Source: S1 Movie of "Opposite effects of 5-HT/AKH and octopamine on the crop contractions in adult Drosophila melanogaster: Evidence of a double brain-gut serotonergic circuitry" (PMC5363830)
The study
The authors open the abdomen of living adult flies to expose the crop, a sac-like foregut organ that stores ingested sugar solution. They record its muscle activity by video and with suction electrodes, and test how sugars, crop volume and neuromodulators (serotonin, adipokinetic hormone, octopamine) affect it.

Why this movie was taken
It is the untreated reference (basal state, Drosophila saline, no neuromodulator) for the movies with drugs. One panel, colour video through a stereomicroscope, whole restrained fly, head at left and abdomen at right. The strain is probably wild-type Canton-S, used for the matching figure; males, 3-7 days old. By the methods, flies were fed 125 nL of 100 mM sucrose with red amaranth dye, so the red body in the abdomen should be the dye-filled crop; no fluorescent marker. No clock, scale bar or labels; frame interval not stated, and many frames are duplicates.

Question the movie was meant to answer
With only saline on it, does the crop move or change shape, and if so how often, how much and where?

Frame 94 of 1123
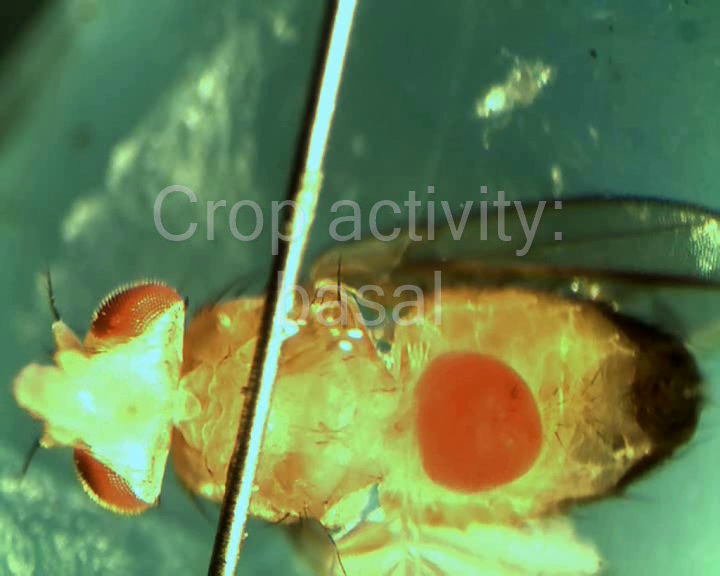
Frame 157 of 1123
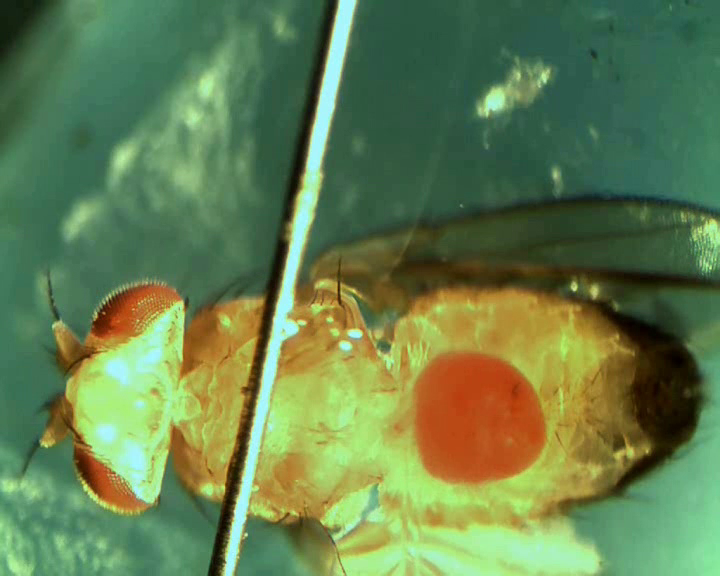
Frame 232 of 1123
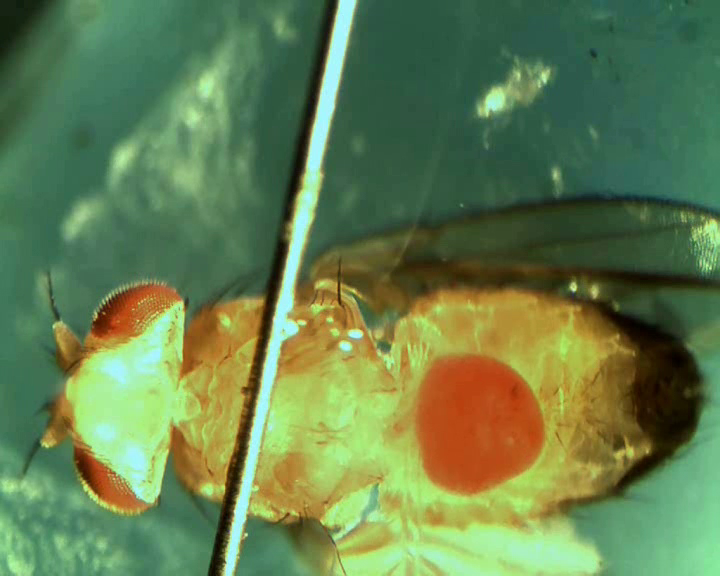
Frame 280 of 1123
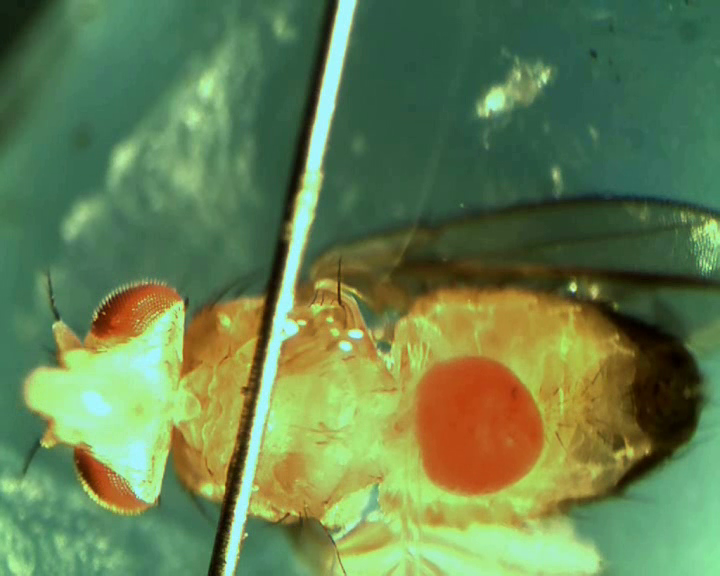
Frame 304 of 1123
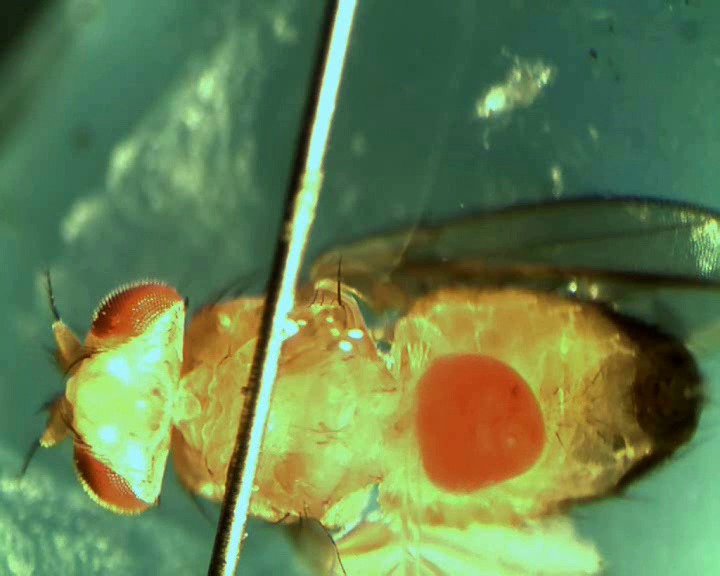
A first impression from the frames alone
The crop contraction may circulate round the sac, with one circuit taking about one beat. The notes treat left squeezes and right dips as separate or alternating events. Placed in order, they trace a circuit: rear-left near 192, front-left near 203, front-right beside the duct at 215-219, right side near 228, rear-left again at 232-234. That takes about 40 frames, close to the 38-frame left beat. Parts of the order recur later: rear-left 685, front-left 695, rear-right 713, rear-left 737, and right dips fall about half a beat after left squeezes near 739-791. One activation wave re-entering its own path round the muscle net could set the period by its travel time, without a fixed pacemaker. It would also explain the forward-moving left dents and the half-beat lag on the right. The circuit is my inference: only one round is well resolved, and many beats show no clear right-side phase.

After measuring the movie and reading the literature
Fly crop squeezes do not circle the sac
In one untreated fly, no squeezing wave could be followed all the way round the sugar-storing crop: waves on one side died near the duct, and on the other side most ran against the proposed circuit.

The claim needs three things: the dent must cross the front, go back along the upper margin, and lead to the next lower beat. The first two came out against it. The third is undetected: lower and upper curvature signals show no coupling above shifted data (p=0.92, 0.94, 0.52), with few events. Electrical re-entry itself cannot be tested in a silhouette video.

What is seen. I traced the dyed sac's margin in every decoded frame and plotted its movement and flattening against angle and time. The dents the reader listed at 185-250 are real. Lower dents are true travelling waves: all 12 listed after frame 220 slope from rear to front, 9 strongly. But in 12 of 13 lower beats tested, nothing deeper than 0.8 px crosses the front within 40 frames. A synthetic circuit 1 px deep would have shown as 1.0 px there; a fainter one would be missed. The exception is the beat the reader chose, and even there the upper dent moves toward the duct, 300 degrees at frame 223 and 260 at 227.

Upper dents mostly run the wrong way for a circuit: 11 of 14 by curvature. The result depends on the measure. By radius it is 7 of 11, with two in the circuit's sense and two with no direction, and an earlier automatic list split evenly. Upper dents do follow 6 of 13 lower beats, so the half-beat lag is sometimes there. I therefore keep 'mostly toward the duct' for the upper side at about 65%. Lower beating also stops twice for long periods and restarts without a visible circulating wave, and the earliest lower waves run front to rear. Proboscis rhythm does not explain the timing.

The best account for this one fly is separate local waves with changeable direction. Which tissue starts them, and whether the sides are independent, is untested.

Under serotonin (S3) partial sweeps of the opposite sense seem to appear. Curvature coupling does not confirm them (p=0.22), two of eight rounds reverse, and radius is mixed with displacement of the whole sac. I lowered that reading to 15%.

The paper counts P5 contractions along one line and plots rates and amplitude classes; Figs 1, 3, 5, 6, 7 and 8 show no wave direction. The nearest opened paper outside flies maps directional waves in crayfish hindgut (PMC12173514). Nothing here supports a new pacing mechanism.

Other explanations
1. One wave re-entering round the visible margin and setting the beat (the claim): about 4%. For: ordered dents at 192-234; upper dents after 6 of 13 lower beats. Against: no front continuation in 12 of 13, upper direction, pauses.
2. Re-entry through an unseen face, or a visible wave below about 0.8 px at the front: about 8%. Cannot be excluded by a silhouette; pauses and early reversal count against it.
3. Upper dents partly passive, from displacement by the lower squeeze: about 10%. For: radius of the two sides is anticorrelated at lag 0 (-0.75 and -0.58). Against: upper dents remain in curvature, which ignores translation.
4. Proboscis drive: about 2%. Lower R=0.16, p=0.64; upper R=0.12, p=0.82; extensions continue in crop pauses.
5. Tracking or duplicate-frame artefact: about 1% for lower waves (raw frames; second tracker); higher for faint upper dents, which the second tracker shows more weakly.

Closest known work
Nearest: PMC5363830 (source, opened): same movies; crop pumps P4 and P5 can desynchronise; no spatial map within P5.
PMC3841069 (opened by keyword): blowfly crop lobes; rates, suggested myogenic basis; no wave map in passages read.
PMC5681264 (opened by keyword): D. suzukii crop contractions counted; no direction in passages read.
PMC12173514 (opened by keyword): crayfish hindgut space-time maps; directional myogenic waves, mostly posterior to anterior; 5-HT disrupts coordination. Same kind of behaviour, tubular gut.
PMC8675931, PMC5319669: search hits, not opened.
Left as new: only a margin map of wave direction in one fly's crop; no new mechanism.

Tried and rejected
Wrong-centre tracking and a failed S2/S3 threshold tracker were discarded; a path-following tracker replaced the latter. Lag maps were ambiguous across rear and upper side. First S3 sweep regressions gave poor fits (|r|<0.6); narrower windows gave higher r but are selected. S3 index: lower -0.62 clears surrogates, rear -0.20 and upper -0.06 do not. Synthetic circuit control: index weak at 2 px and not usable at 1 px; front depth recovers 1.0 px. S4 was not segmented. Eight of ten literature searches used; none returned a map of wave direction in a fly crop.

